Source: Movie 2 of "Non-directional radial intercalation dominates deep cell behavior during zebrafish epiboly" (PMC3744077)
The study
The authors track blastoderm cell nuclei in 3D in zebrafish embryos from sphere stage to 50% epiboly, and use image analysis to detect cells that intercalate (insert between neighbours) and classify their direction.

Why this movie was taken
It renders individual example events within small groups of cells, from a wild-type embryo. Nuclei carry NLS-tomato (grey, confocal); stacks were taken every 1.05 min. Panel C: lateral view, animal pole up, of an 18 µm thick animal–vegetal sheet; crosses are tracked nuclei; cyan outlines are boundaries computed from nuclei (Voronoi), not stained membranes. Colours mark computed classes: green, upward (more exterior level); red, downward (more interior); blue, lateralward. The coloured box appears to mark the group rendered in 3D above (A, B; axes in µm); how A and B differ is not stated in the available text. A title card reads 'Downward Intercalation'; a green-framed example also appears. Clock printed; it may restart between examples. Scale bar 100 µm.

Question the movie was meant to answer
How do individual cells move relative to their immediate neighbours during a detected event?

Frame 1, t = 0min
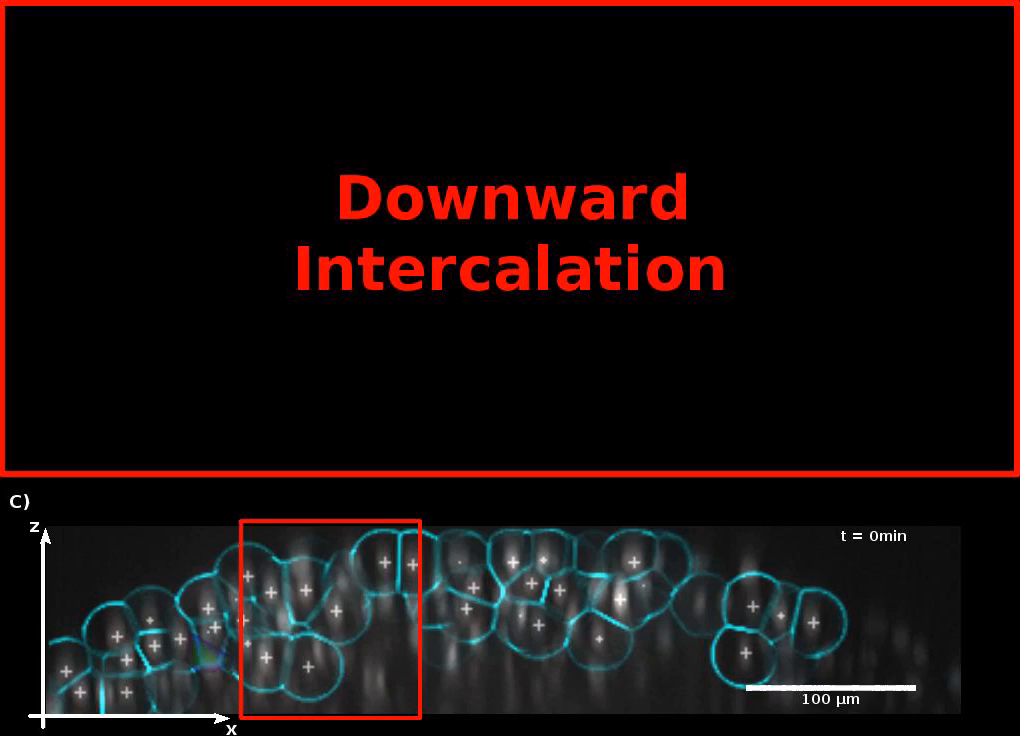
The early zebrafish blastoderm is a cap of cells sitting on one large yolk cell: a thin enveloping layer covers loosely packed, motile deep cells, and the yolk syncytial layer lies beneath. From sphere stage to 50% epiboly the cap thins and spreads over the yolk as the yolk domes upward. Other work attributes much of this thinning to radial intercalation, in which deep cells insert between neighbours at another depth, with E-cadherin adhesion letting cells hold together while they exchange contacts. Classically the emphasis fell on outward moves; this example will test how a cell moves inward past its immediate neighbours.

At time zero the sampled sheet forms an arch, mostly about two to four tracked cells deep, with cells stacked at staggered levels. That leaves room for exchange between exterior and interior positions. The boxed group, on one flank of the arch, includes both superficial and deeper nuclei, but no cell in it is yet marked as moving downward. One cell just outside it carries faint class colouring, too mixed to read. NLS-tomato reports nuclear position only, so the rounded outlines cannot show protrusions or true contacts. A single frame shows arrangement, not motion, and the clock alone does not fix the stage.

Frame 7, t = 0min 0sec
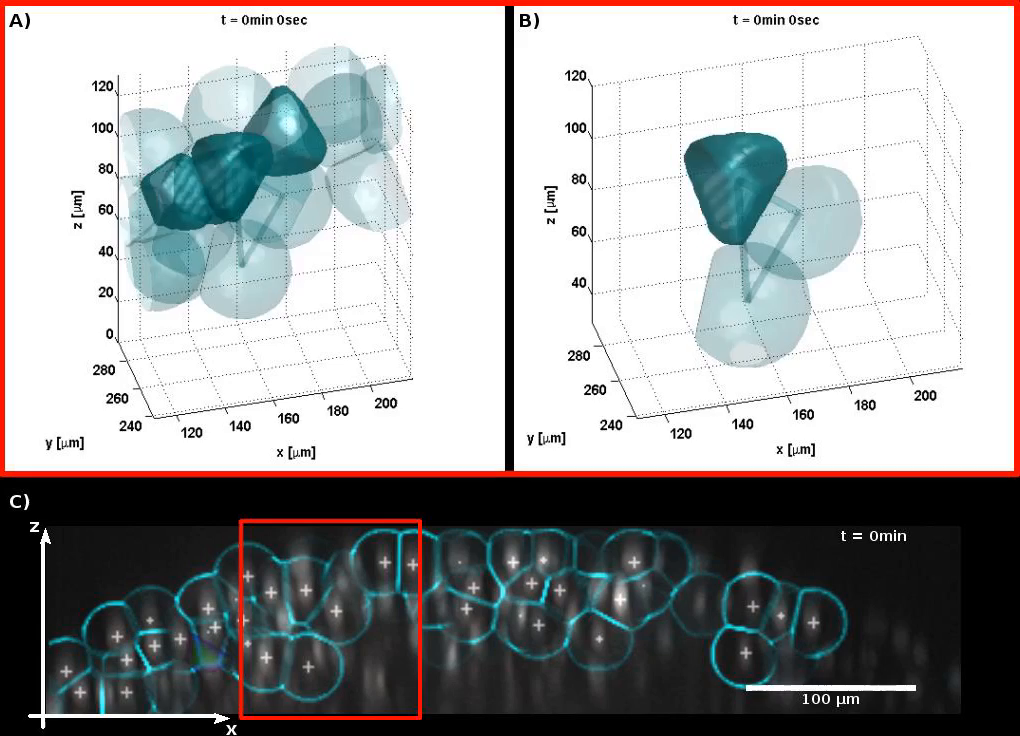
The tissue has not moved: the nuclei in the sheet hold the same positions and the clock still reads zero, so this is the starting arrangement, now shown in depth. The boxed group is a three-dimensional stack, with one darker-rendered cell above two paler, deeper neighbours that are themselves offset in height. Rods join the centres of all three and carry no class. The darker cell's body barely reaches the lowest one, so the rods probably mark the trio being followed and need not mean that each pair touches. If the darker cell is the one that will go inward, it would have to pass between the other two, which would give up their shared contact as it gains a place at their level. That is a guess until it moves.

In the fuller group, other cells lie around and above this cell, so it is probably a deep cell rather than part of the enveloping layer. Its wedge shape, narrowing inward, is tempting to read as early insertion, but the computed boundaries would produce such a shape from neighbour positions alone.

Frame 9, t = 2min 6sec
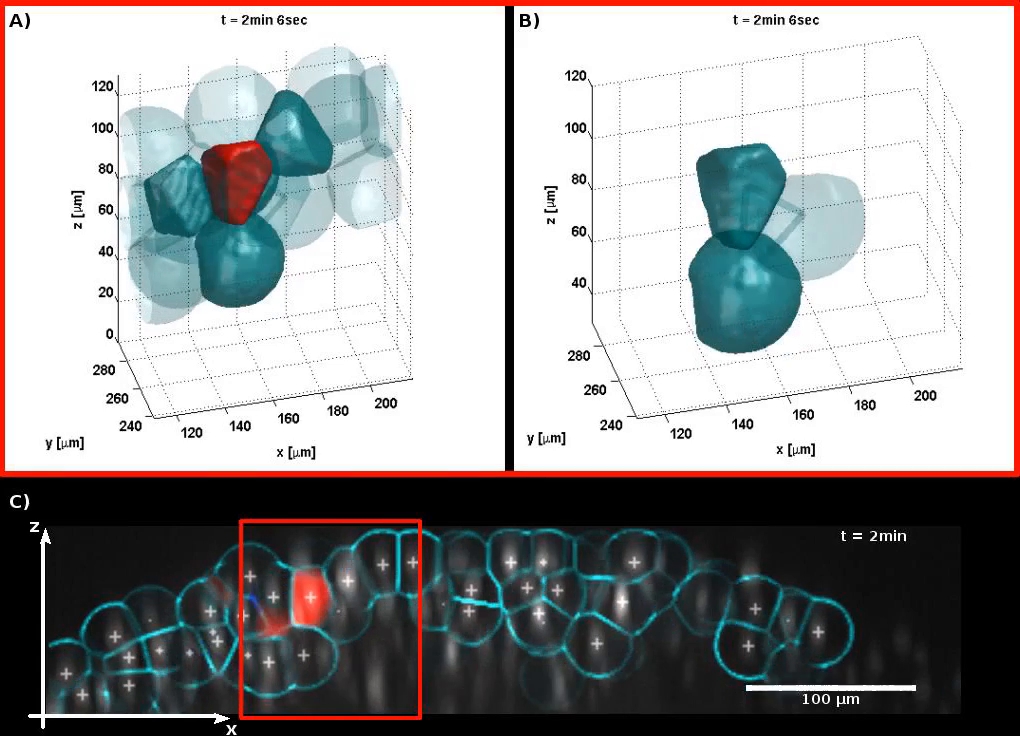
The cell now marked as moving downward has begun to settle inward among its neighbours, and a deeper cell is coming up to meet it. Over two minutes, mostly in the second, its nucleus sinks by about 4 µm while the nucleus beneath rises by about 6 µm, both well under a cell diameter. Their computed bodies now meet closely, with the upper cell narrowed above the lower one.

So "downward" here describes a changing neighbour arrangement rather than a long inward migration. Deep cells probably achieve this by pulling on and remodelling adhesive contacts, but being squeezed inward by neighbours would give the same nuclear shift. The narrowing does not decide between these, since it is computed from nuclear positions.

I earlier used darker shading to single out the candidate mover; the deeper cell has now darkened too, just as the two bodies meet, so shading alone does not identify the mover. The flanking deep cell is still pale. The rods among the trio remain unclassed, so they cannot show whether the two deeper cells still touch, and their predicted separation has not been shown.

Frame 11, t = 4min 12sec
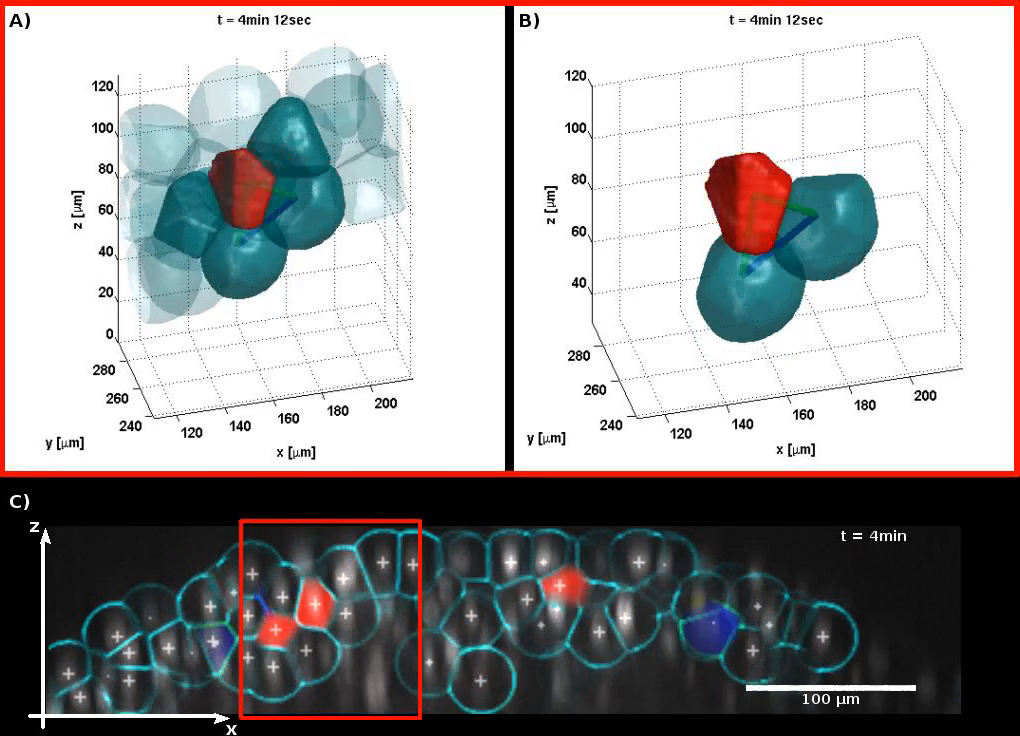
The downward-moving cell now appears to wedge between its two deeper neighbours, gaining the second as a contact while sinking only about 4 µm. The flanking deep cell joins the highlighted group by about 3 min, when the links among the trio become classified. Shading therefore probably marks contact with the mover, which explains why several cells are dark. The mover's links to both deeper cells share one class and the link between those cells has another. The first probably marks gained contacts; the second may mark the pair as still in contact.

By 4 min the two deeper nuclei lie a little over 30 µm apart, no farther than at 2 min, because the lower one has risen toward the others. Their predicted separation has therefore not begun, and the mover gains its new contacts before the pair gives up its own. Deep cells could exchange contacts this way by turning over E-cadherin adhesions, whether by pulling or being pushed.

A neighbouring cell and one nearer the crown are also now classed downward, and two on the flanks lateral, so this exchange is not isolated.

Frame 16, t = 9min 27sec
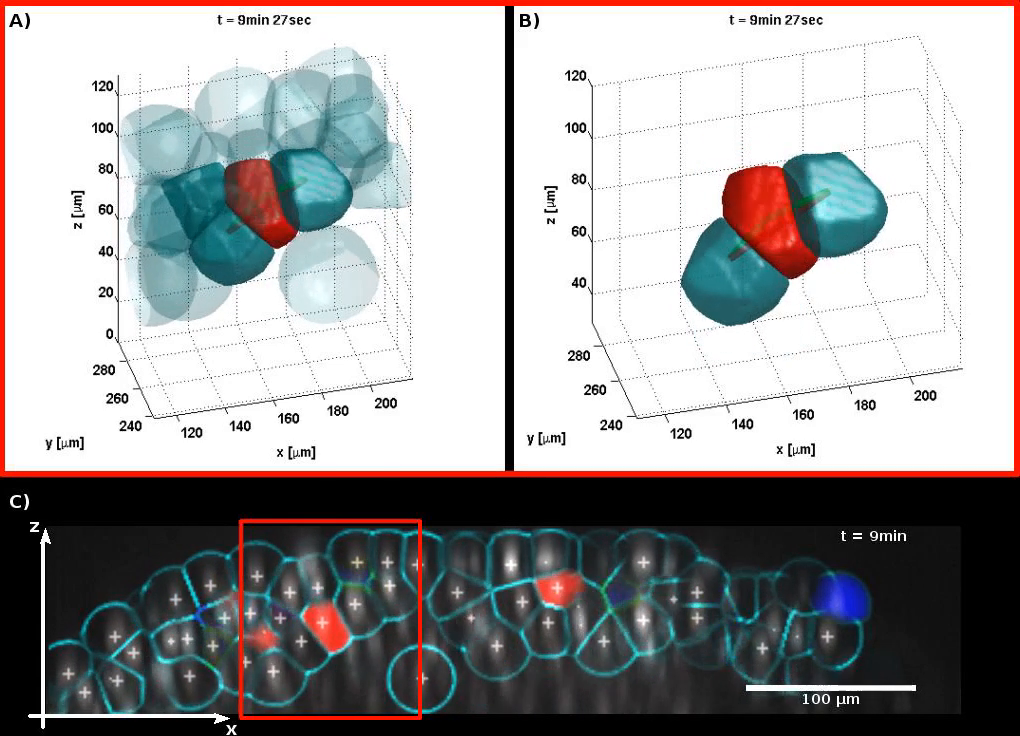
The mover completes its insertion: the two deeper cells that began as neighbours now lie on opposite sides of it. At about 5 min the link between them changes class and their nuclei move from a little over 30 to nearly 40 µm apart. The link is still drawn afterwards, passing behind the mover, so the change of class, not disappearance, probably marks the lost contact. The mover's links to both keep their gained class. By 6 min a more exterior cell drops out of the shaded contact set, so the mover probably gives up an outer neighbour as it gains deeper ones.

The main swap takes about two minutes; the trio then adjusts slowly into an oblique row. The mover descends by about 11 µm, passing from above the flanking nucleus to below it, and shifts a few micrometres sideways. The flanking and lower cells each rise by about 5 µm. "Downward" is thus a reciprocal exchange in which neighbours move too. By 9 min the mover's computed body extends inward between them.

Holding adhesion on some faces while releasing it on others would keep the tissue cohesive during such a swap, but nuclei cannot show whether the mover pulls itself in or is pushed.

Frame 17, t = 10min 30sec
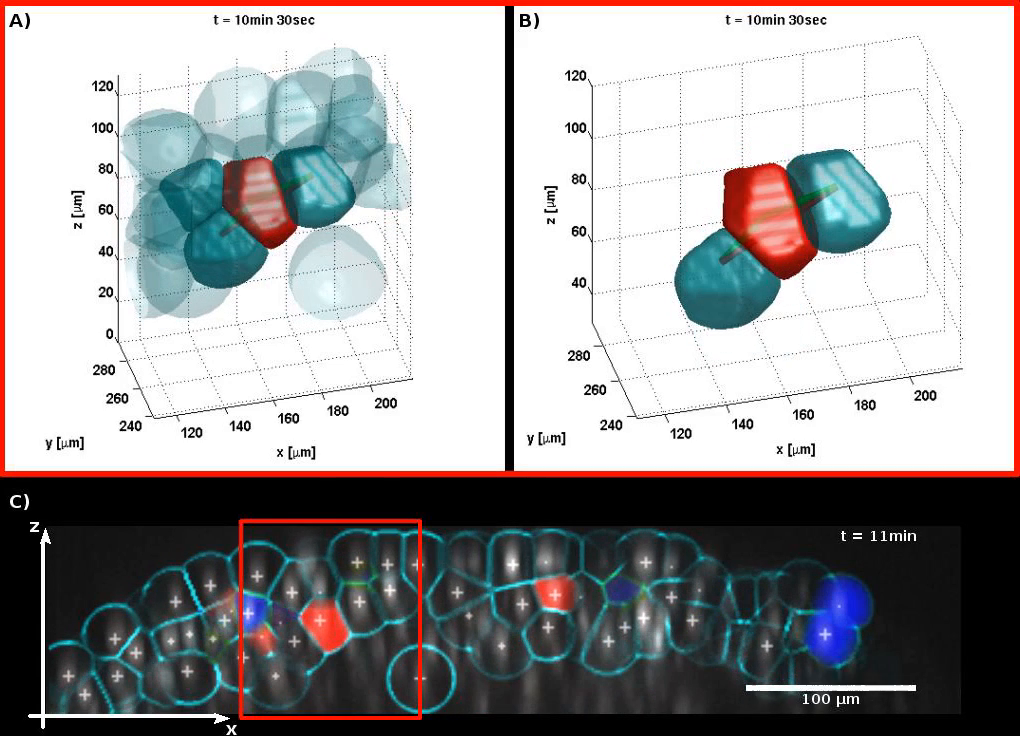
The inserted cell holds its new place. Its links to both former neighbours keep their gained class, the pair's own link keeps the class it took on at separation, and the mover barely shifts over this minute, so the exchange looks stable for now rather than a brief jostle. The lower cell edges perhaps 3 µm farther away, close to tracking noise. Such a hold suggests that the newly gained contacts can bear the local forces, though adhesion itself is not seen.

Around it, the tissue keeps rearranging in another direction. A cell on the boxed flank, beside another downward-classed cell, is now classed as lateral, and on the far flank a second lateral cell appears directly beneath the one already marked. Lateral insertion would widen the sheet without changing a cell's depth. The neighbouring classifications could mean that one exchange makes room for another, or that both reflect a shared local strain; one time step cannot separate these.

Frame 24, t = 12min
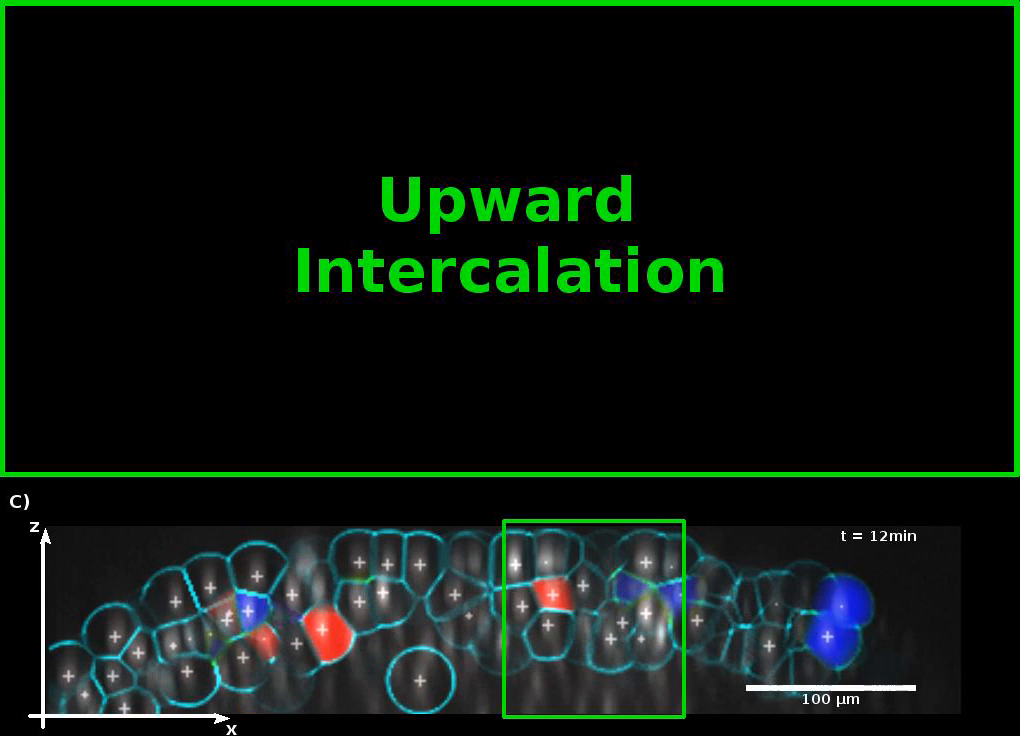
The tissue keeps exchanging neighbours in several directions at once as attention moves from the flank to a group near the crown. Within that group, a second cell just beneath the outer level is now classed as lateral, close to the one already marked, while a nearby cell stays classed as downward. None is yet classed as upward, so the event announced by the title has not been seen. The mix of directions suggests that cells rearrange according to local space and contacts, rather than all following one inward or outward cue, though nuclear tracks cannot reveal what drives them.

The first example's mover, still classed as downward, sinks perhaps 4–5 µm more while nearby nuclei shift less. My earlier "holds its new place" was therefore premature: the exchange may be complete, but the cell is still settling. Its contacts can no longer be followed. If the upward event mirrors the inward one, a deeper cell should separate two more exterior neighbours.

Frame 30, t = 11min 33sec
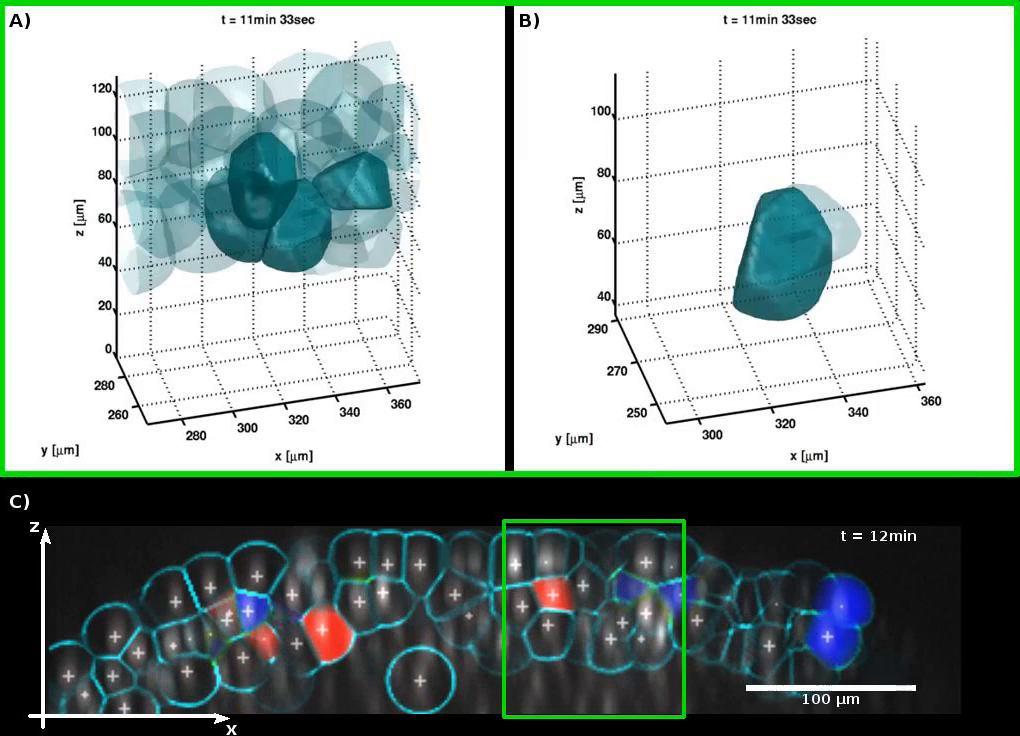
The tissue has not moved: nuclei and class markings in the sheet are unchanged, and 11 min 33 s is probably the exact time that the sheet view rounds to 12 min. What is new is the starting arrangement in depth of the group near the crown.

A tall deep cell stands in the inner part of this group, spanning roughly 35–75 µm in height, with one paler cell partly hidden behind it. In the fuller group a similar cell sits low among other shaded cells, one of them clearly higher, and unshaded cells rise well above them. It is probably the candidate for upward movement, with room to insert outward while remaining among deep cells and not joining the enveloping layer.

If shading again marks contact, it already touches cells at its own and higher levels. Its tall shape is no sign of active extension, since neighbour spacing alone sets it. The outer pair it might separate is not yet identifiable.

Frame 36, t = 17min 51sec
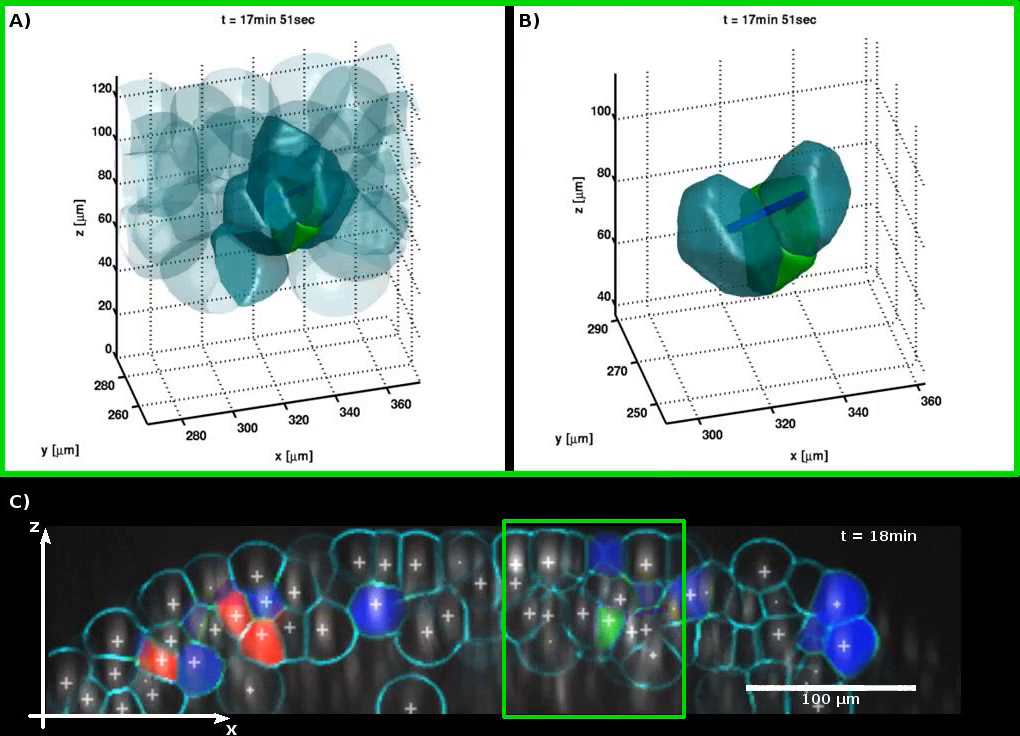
A deep cell is now inserting outward between two neighbours, the mirror image of the inward exchange. For about two minutes the group changes little. The right-hand neighbour joins the shaded contact set by about 15 min and the left-hand one by 16 min. The left-hand cell is not drawn in the close group before then and appears all at once, so a newly tracked nucleus, or a division, could explain its arrival and the timing of that contact is uncertain. The lower cell, probably the tall candidate I picked, is classed as upward at about 17 min. Within a minute its nucleus rises about 5 µm and its upper part reaches between them.

The outer pair adjusts too: from 16 to 18 min the right-hand nucleus rises and the left-hand one sinks, each by roughly 5–8 µm, and the link between them lengthens. That link keeps the class the first pair had before separating, so these two are probably still in contact.

Deep cells could do this by gaining adhesion on the two new faces while the shared one loosens; pulling and being pushed remain indistinguishable. A cell exterior to the mover is newly classed as lateral, so outward entry may be coupled to sideways accommodation, though this is only coincidence in time.

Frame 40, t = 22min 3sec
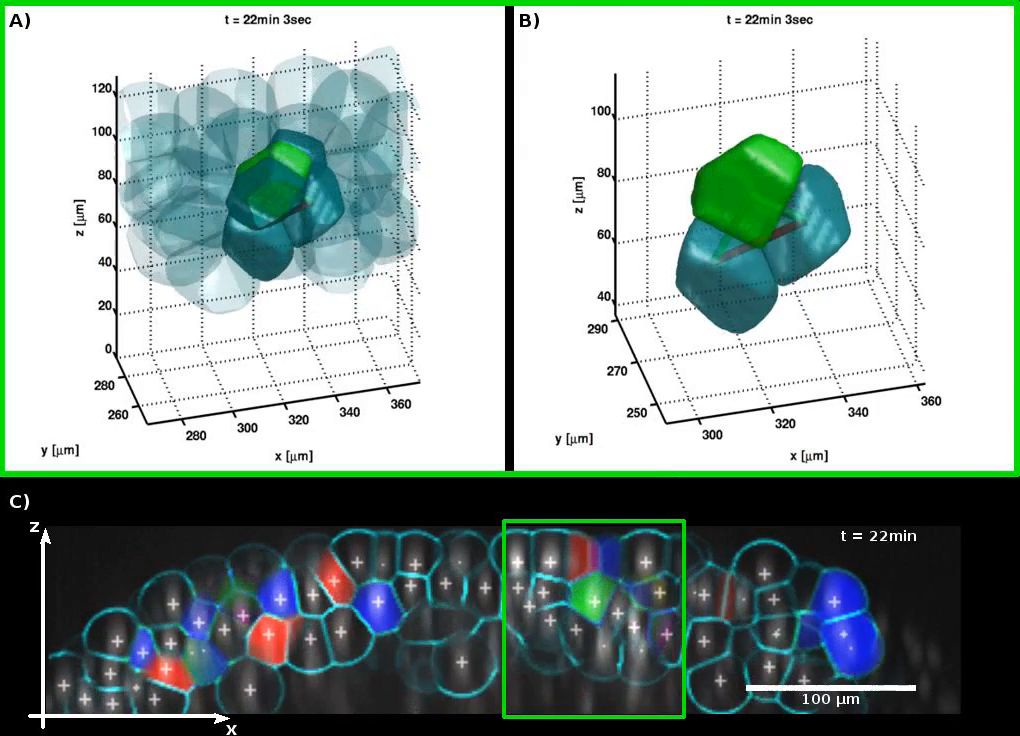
The outward-moving cell passes between its two neighbours and comes to sit mostly exterior to them, its narrowed inner end still wedged at their junction. Its nucleus rises by roughly 10 µm, about half of it in the first minute, while both flanking nuclei sink by perhaps 8–10 µm, so this too is a reciprocal exchange. Between about 19 and 20 min the pair's link switches to the class the inward example's pair took on at separation, so this probably marks their lost contact. The mover's links to both were already classed as gained. A more interior cell has left the shaded contact set by 19 min, so the mover probably sheds an inner neighbour as it rises.

The outward version is slower: at least four minutes pass between both neighbours joining the contact set and the pair's switch, against about two minutes in the inward example. The pair spread most around 20 min, then come 2–3 µm closer below the mover without regaining their earlier class.

A cell exterior to the mover is classed as downward from 20 min. Inward yielding may make room for outward entry, but push and pull remain unresolved.

